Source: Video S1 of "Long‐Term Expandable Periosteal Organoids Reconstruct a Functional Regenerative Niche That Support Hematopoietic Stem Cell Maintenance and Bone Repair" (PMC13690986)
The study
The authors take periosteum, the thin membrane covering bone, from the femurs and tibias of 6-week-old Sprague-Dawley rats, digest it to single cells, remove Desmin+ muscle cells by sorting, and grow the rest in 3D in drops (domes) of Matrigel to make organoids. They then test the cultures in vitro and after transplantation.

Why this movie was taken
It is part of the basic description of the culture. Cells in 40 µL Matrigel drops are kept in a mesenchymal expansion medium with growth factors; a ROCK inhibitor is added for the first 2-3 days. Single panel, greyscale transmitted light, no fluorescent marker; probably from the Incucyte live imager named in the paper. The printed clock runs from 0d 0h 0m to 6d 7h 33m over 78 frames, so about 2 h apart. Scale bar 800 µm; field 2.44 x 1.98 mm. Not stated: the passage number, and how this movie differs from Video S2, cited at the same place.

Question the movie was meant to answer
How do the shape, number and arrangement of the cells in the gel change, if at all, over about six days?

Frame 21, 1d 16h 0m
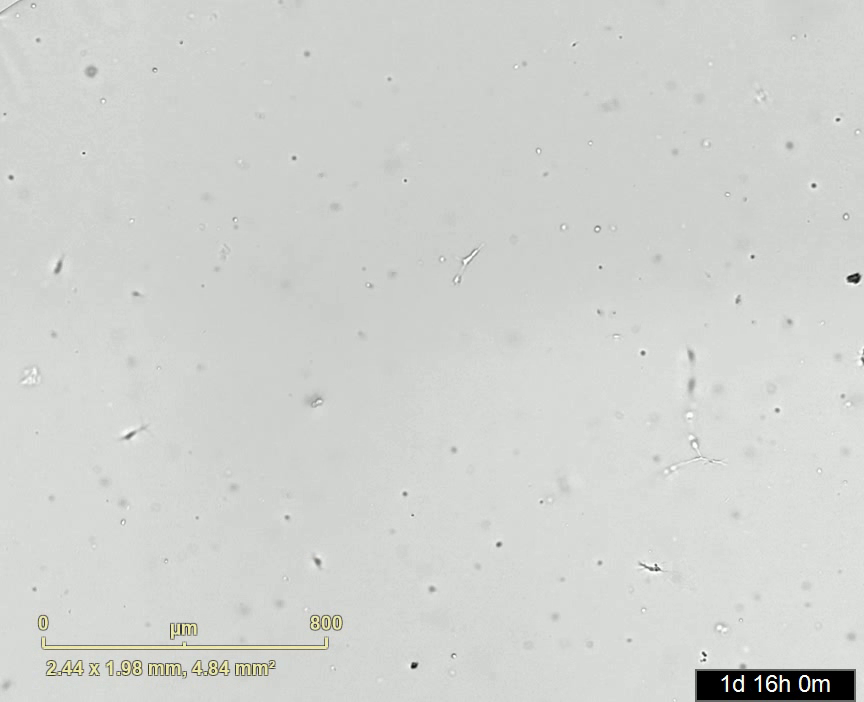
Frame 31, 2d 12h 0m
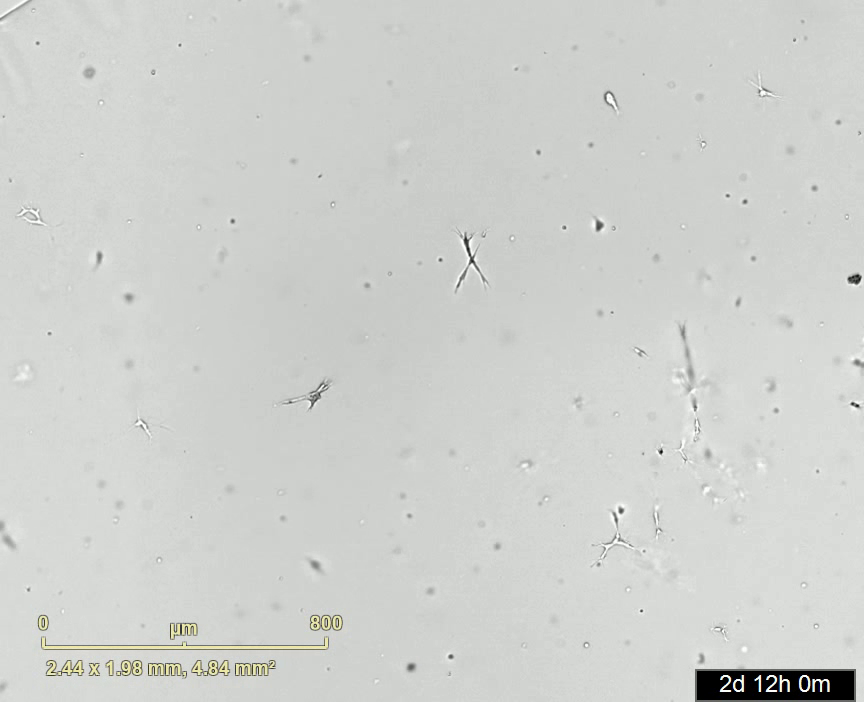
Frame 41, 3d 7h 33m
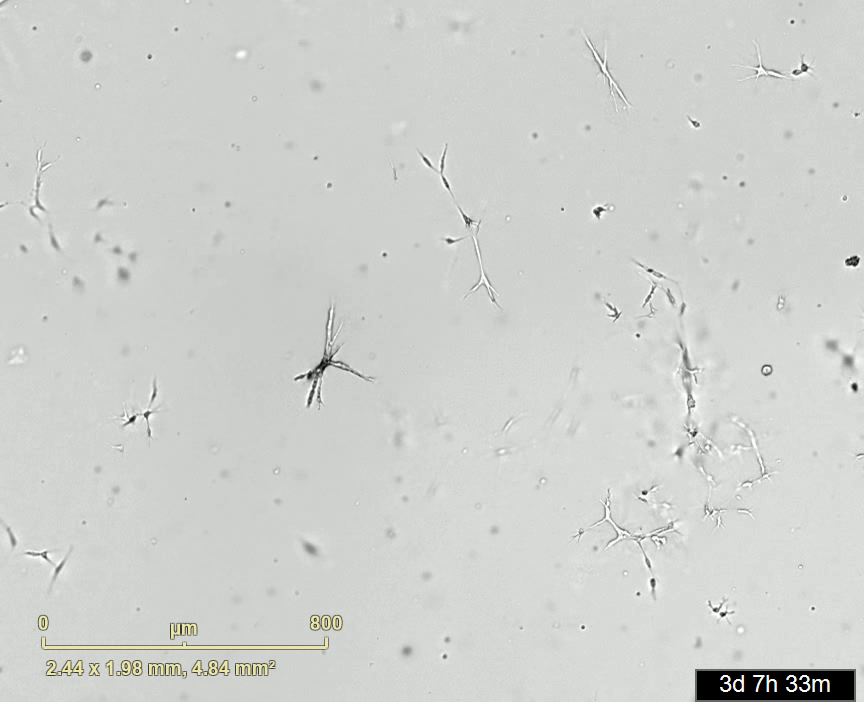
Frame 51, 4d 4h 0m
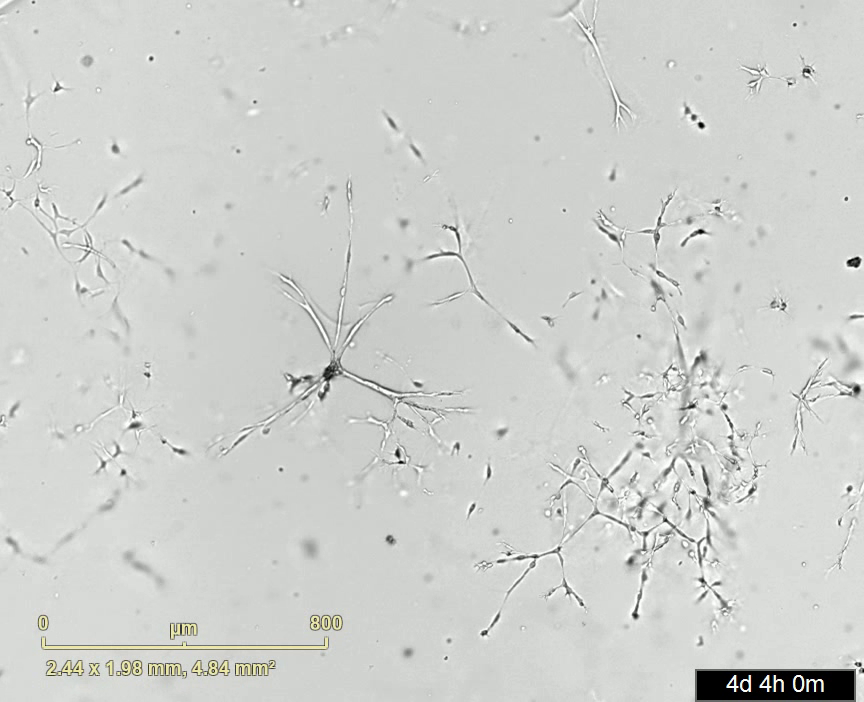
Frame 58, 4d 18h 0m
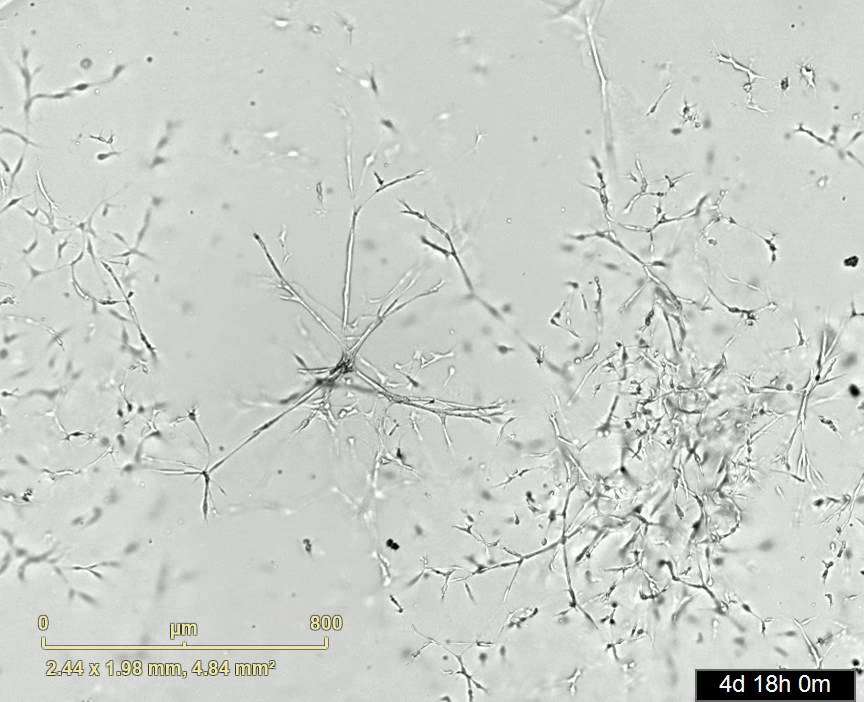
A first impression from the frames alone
Straight-armed colonies may share a 'round, ring-like body first, then sprout' origin. Seen: the star founder is a compact oval ring at 2d 4h and sprouts by 2d 7h. A similar ring near the upper right (2d 4h to 2d 12h) is replaced at almost the same place by two parallel spindles at 2d 16h, which lengthen into a straight bundle. A third ring, about 30 µm wide, sits unchanged in position beside the chain from about 2d 16h, looks larger by 3d 10h to 3d 14h, has a tail at 3d 18h, and a Y-shaped body lies roughly 50-60 µm away at 3d 22h, which becomes the far-right star. Left-colony founders instead spread as thin spindles before 2d without this stage. Inference: founders that swell or multiply as a tight ball or small cyst before sprouting may give cohesive straight-armed colonies, while early spreaders give dispersing ones. Mitotic rounding is an alternative for the star founder, but the third body stays round for about a day. Three cases, and focus can create rings.

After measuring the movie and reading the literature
Some bone-membrane cells ball up, then sprout
In one movie of cells from the membrane around bone growing in gel, 3 of 12 followed founders were compact bodies that then sent out thick cohesive arms, but they were picked knowing the outcome and some thin early-spreading founders also made straight arms, so early shape is not shown to predict later form.

Tests that would decide this (nuclear counts, z-stacks, blind scoring) cannot be run on this movie, and its three cases were chosen knowing the outcome. What follows is limited to 12 founders in one field.

Cells from rat periosteum were seeded in Matrigel. The first reader proposed that straight-armed colonies begin as round bodies that later sprout, while early spreaders scatter.

The sequence is seen. The body beside the vertical chain is sharp and closed for about a day, 2d 14h to 3d 14h, and probably round since about 1d 6h, though then it is blurred. It buds, sends out one tail, and about 8 h later has at least five arm tips; continuous frames make it the far-right star's founder. Its outline stays 39-43 µm until just before budding, so I cannot claim it was swelling or multiplying.

The upper-right body is two-lobed, then a smooth oval for about 6 h, then a straight bundle. The central star fits only loosely: its ring is one frame, between lobed forms with processes, and it sprouts, withdraws into a clump and sprouts again. 'Compact cluster' is fair; 'ring' or 'cyst' is not. That these bodies hold several cells is inferred from lobes and many arms, not counted.

The other nine founders weaken the rule. Of five early spreaders, two scatter cleanly; two join the dispersing right colony but have straight segments or arms on the way; one makes an X and a straight chain while shedding cells. Of the rest, one ring never sprouts, one is a ring for about 4 h before a loose spiky cluster, one small spiky body gives a loose group, and one is unresolved.

Video S2 cannot test this: coarser and densely seeded. The source text describes dome compaction and says organoids are not compact aggregates; I found no founder classes in the passages and supplements read. No figure image was available, so Figure 1B is unchecked. The nearest paper opened shows fibroblast aggregates sprouting radially with Matrigel at high density (PMC12524158).

Judgement: a compact stage before group sprouting is real in two founders and loosely present in a third. Its link to later colony form, and any cause or cell type, is untested. Seeded clumps, delayed spreading and selection all remain possible.

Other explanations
1. Focus effect only: bright centres are lens effects and blur inflates size, so 'cyst' or lumen is unsupported. Sharp frames still show a closed outline that sprouts. About 5% as a full explanation.
2. Mitotic rounding: fits the f45-47 body and may explain the star's one ring frame (about 30% for that frame). Too short for ring 3 (a day of sharp frames) and unlikely for ring 2 (about 6 h sharp).
3. Undissociated clumps at seeding: not excluded, founders are out of focus on day 0, and the upper-left ring was cluster-like at f1. About 25%; would remove the clonal reading.
4. Delayed spreading: all cells start round and some start late. Sprouting at about 2d 6h, 2d 10h and 3d 18h is not synchronous, which fits poorly with inhibitor withdrawal alone but not with local gel differences. About 30%.
5. Chance or selection: three cases picked by outcome, with counterexamples. About 40% as the reason for the apparent link.
Rivals 3-5 overlap.

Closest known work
Nearest opened: PMC12524158 (passages). MRC-5 fibroblasts with Matrigel form spheroid-like aggregates from which radial sprouts grow into networks. Same: aggregate first, collective radial sprouting in Matrigel. Differs: aggregates form above a critical seeding density, not from isolated founders followed over days. Left as new: only that 3 isolated periosteal founders passed through a compact body before cohesive arms, beside other founders in the same gel that did not.
PMC13690986 (source, opened in passages): same culture, dome-scale description only.
Not opened, abstract openings only: PMC6710272 (pheno-seq, visual form of 3D cancer spheroids linked to expression); PMC6447157 and PMC13473582 (time-lapse heterogeneity of bone marrow stromal colonies). They may hold closer results than their openings show.

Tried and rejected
Whole-frame registration as exact drift: unreliable in early frames. Growth of ring 3 before budding: rejected on checking, because sharp frames f36-43 stay at 39-43 µm and the later rise includes the bud; f39 was badly segmented. A 10 h ring for ring 2: narrowed to about 6 h, since a tail is present from f30. 'Too fast for one cell to divide' as proof of multicellularity: weakened, since arms may be processes. Video S2 as a test: too coarse and dense. The dark body near (600, 225) as a clean counterexample: fate unclear. Ring shape alone as a mark of a sprouting founder: rejected.

